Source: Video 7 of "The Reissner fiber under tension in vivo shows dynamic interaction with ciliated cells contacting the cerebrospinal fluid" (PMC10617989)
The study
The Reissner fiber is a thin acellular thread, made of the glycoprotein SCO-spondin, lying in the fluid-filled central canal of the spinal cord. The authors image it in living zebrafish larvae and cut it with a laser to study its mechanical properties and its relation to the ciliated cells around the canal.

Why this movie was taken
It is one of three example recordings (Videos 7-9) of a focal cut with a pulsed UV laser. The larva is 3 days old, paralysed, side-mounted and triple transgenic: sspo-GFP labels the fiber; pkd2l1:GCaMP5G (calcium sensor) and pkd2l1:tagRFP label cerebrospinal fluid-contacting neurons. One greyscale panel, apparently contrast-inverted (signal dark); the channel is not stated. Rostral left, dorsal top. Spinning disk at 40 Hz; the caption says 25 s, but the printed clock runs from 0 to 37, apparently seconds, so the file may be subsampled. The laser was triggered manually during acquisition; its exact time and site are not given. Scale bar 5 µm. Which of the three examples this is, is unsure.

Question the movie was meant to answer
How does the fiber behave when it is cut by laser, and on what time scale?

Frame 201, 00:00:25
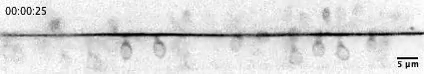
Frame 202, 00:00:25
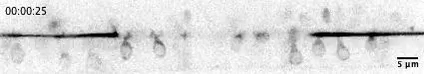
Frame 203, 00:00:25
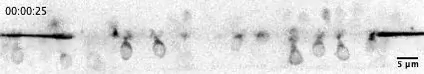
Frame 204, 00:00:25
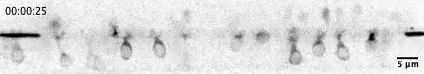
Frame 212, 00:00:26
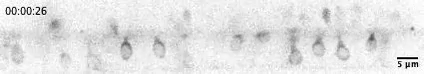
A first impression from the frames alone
Thickening appears first at the free ends and reaches more distant fiber one frame later. Seen: in the first cut frame the free ends are thick and dense, while fiber near the caudal edge of the view and in the far-rostral stretch still looks close to its pre-cut width. One frame later the remaining stump is thick along its visible length, and the caudal stump is still thickest near its tip. Inference: release of strain may spread along the fiber as a front, as expected when fluid drag or local contacts resist sliding; a thread limited only by its own internal friction should shorten more evenly. This is more specific than saying that the stumps are thicker.

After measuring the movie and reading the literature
Cut Reissner fiber is densest near its ends
After a laser cut, the thread in the fish's spinal canal is denser near its free end than farther away (4 of 5 measurable ends in three movies), but whether this density spreads along the thread as a front is not shown, because a dense end simply sliding along explains the later frames equally well.

The Reissner fiber is held stretched, and when cut its ends fly apart. The first reader saw the free ends thicken first and distant fiber one frame later, and inferred strain release spreading as a front. The test this needs, following marks on the fiber, cannot be made from these files, and the substitute came out against a clear front. In Videos 8 and 9, frame by frame, outer positions rise out of order or only as the dense end approaches: a dense end zone travelling with the tip. In this movie the caudal tip moves farther between frames 202 and 203 than the stump left in view is long, so transport alone could explain 'one frame later'.

What is seen is a gradient. Fiber is denser near the free end than farther away in 4 of 5 measurable stumps: 3 of 3 caudal, 1 of 2 rostral. In this movie the caudal stump gained about a third near the tip and about an eighth at the far edge in the first cut frame; the difference, 0.21, compares with 0.023 in uncut frames. Clipping to black hides compaction near the tip, and the outer fiber was not copied by the codec. The rostral stump here fails: its thick-to-thin step does not move with the fiber, and density near the left edge matches that near the tip.

The likeliest cause, untested, is an elastic fiber relaxing from its free end against distributed drag. Folding at the tip, uneven focus and uneven pre-tension remain possible, the first mainly in slow Video 8.

The source paper already assumes relaxation from the free end against drag, but plots only tip positions; its Figure 3A1 displays thick stumps without comment. It is the nearest paper opened. A stress-fiber cutting study also follows ends. Searches found no density profile for a cut Reissner fiber.

What is left is size. The paper's fitted values predict about 5% compaction, nearly flat across the view, whereas this caudal stump shows at least a third, falling with distance. A larger local stretch would imply a much smaller diffusion coefficient. That rests on one well-measured stump in an 8-bit, clipped, subsampled file with unknown gamma, and a single diffusive profile does not close the mass budget, so no value is claimed. Raw 40 Hz, unsaturated recordings with bleached marks would settle it.

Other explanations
(1) Transport: dense end material sliding through the view. Explains the frame-203 rise here and much of Videos 8-9; about 60% as sufficient for the 'one frame later' part.
(2) Fold, coil or hook at the tip below resolution (the paper's 'flower') rather than axial compaction. For: hooked tips in Video 8. Against in this movie: the fiber is straight and the gradient extends over more than 10 µm. About 20% here, about 50% in Video 8.
(3) Uneven focus/illumination or already thicker fiber. Fits the rostral stump here (about 50%); caudally about 15%, because the fiber that slid in was no brighter than the local fiber.
(4) Uniform shortening: disfavoured caudally (flat fit worse); under 10%. For the rostral stump here it cannot be excluded.
(5) Pre-tension or stiffness varying along the fiber: about 10%, untested.
(6) Codec/display artefact: about 5%; copied blocks excluded, gamma unknown.
(7) Calcium-sensor signal of neighbouring cells: explains spots near x 15, 55, 115 and 372, not the caudal trend, whose profile fit masks x 364-382.

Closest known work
Nearest opened: PMC10617989 (source paper). Same movies and same idea (relaxation from the free end against drag). Left as new: a measured signal-per-length profile along the stumps, and its mismatch with the paper's fitted strain and D. PMC4559901 (opened): laser-cut actin stress fibers, end retraction fitted with a Kelvin-Voigt cable; discusses local versus whole-fiber contraction and pinning; a different, contractile, attached fiber, and no density profile in the passages read. PMC6473708 (not opened): review of relaxation of end-tethered DNA, the physics family of the paper's analogy. PMC6089837 and PMC7591253 (not opened): Reissner fiber biology; the abstract openings do not mention cutting. No search returned a compaction profile of a cut Reissner fiber; the search covers titles and abstracts of open papers only.

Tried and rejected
A travelling front: tested frame by frame in Videos 8 and 9 and not supported; bins rise out of order (x 372-388 in Video 8, x 360-384 in Video 9) or only as the tip arrives. The automatic tip finder failed in Video 9 (stuck at x about 231, a bright cell), so tip progress there is read from the emptying bins and the frames. A rostral front in this movie: rejected as unproven. A first profile for Videos 8 and 9 mis-traced the fiber and was redone. Rostral values in Video 9 and the x 388-404 bin in Video 8 are meaningless (almost no pre-cut fiber signal) and not used. Censored Gaussian amplitudes in clipped columns were unstable (547 beside 238) and not used. No value of D is claimed: the fitted profile (length 16 µm, amplitude 0.43) predicts less retraction than seen.

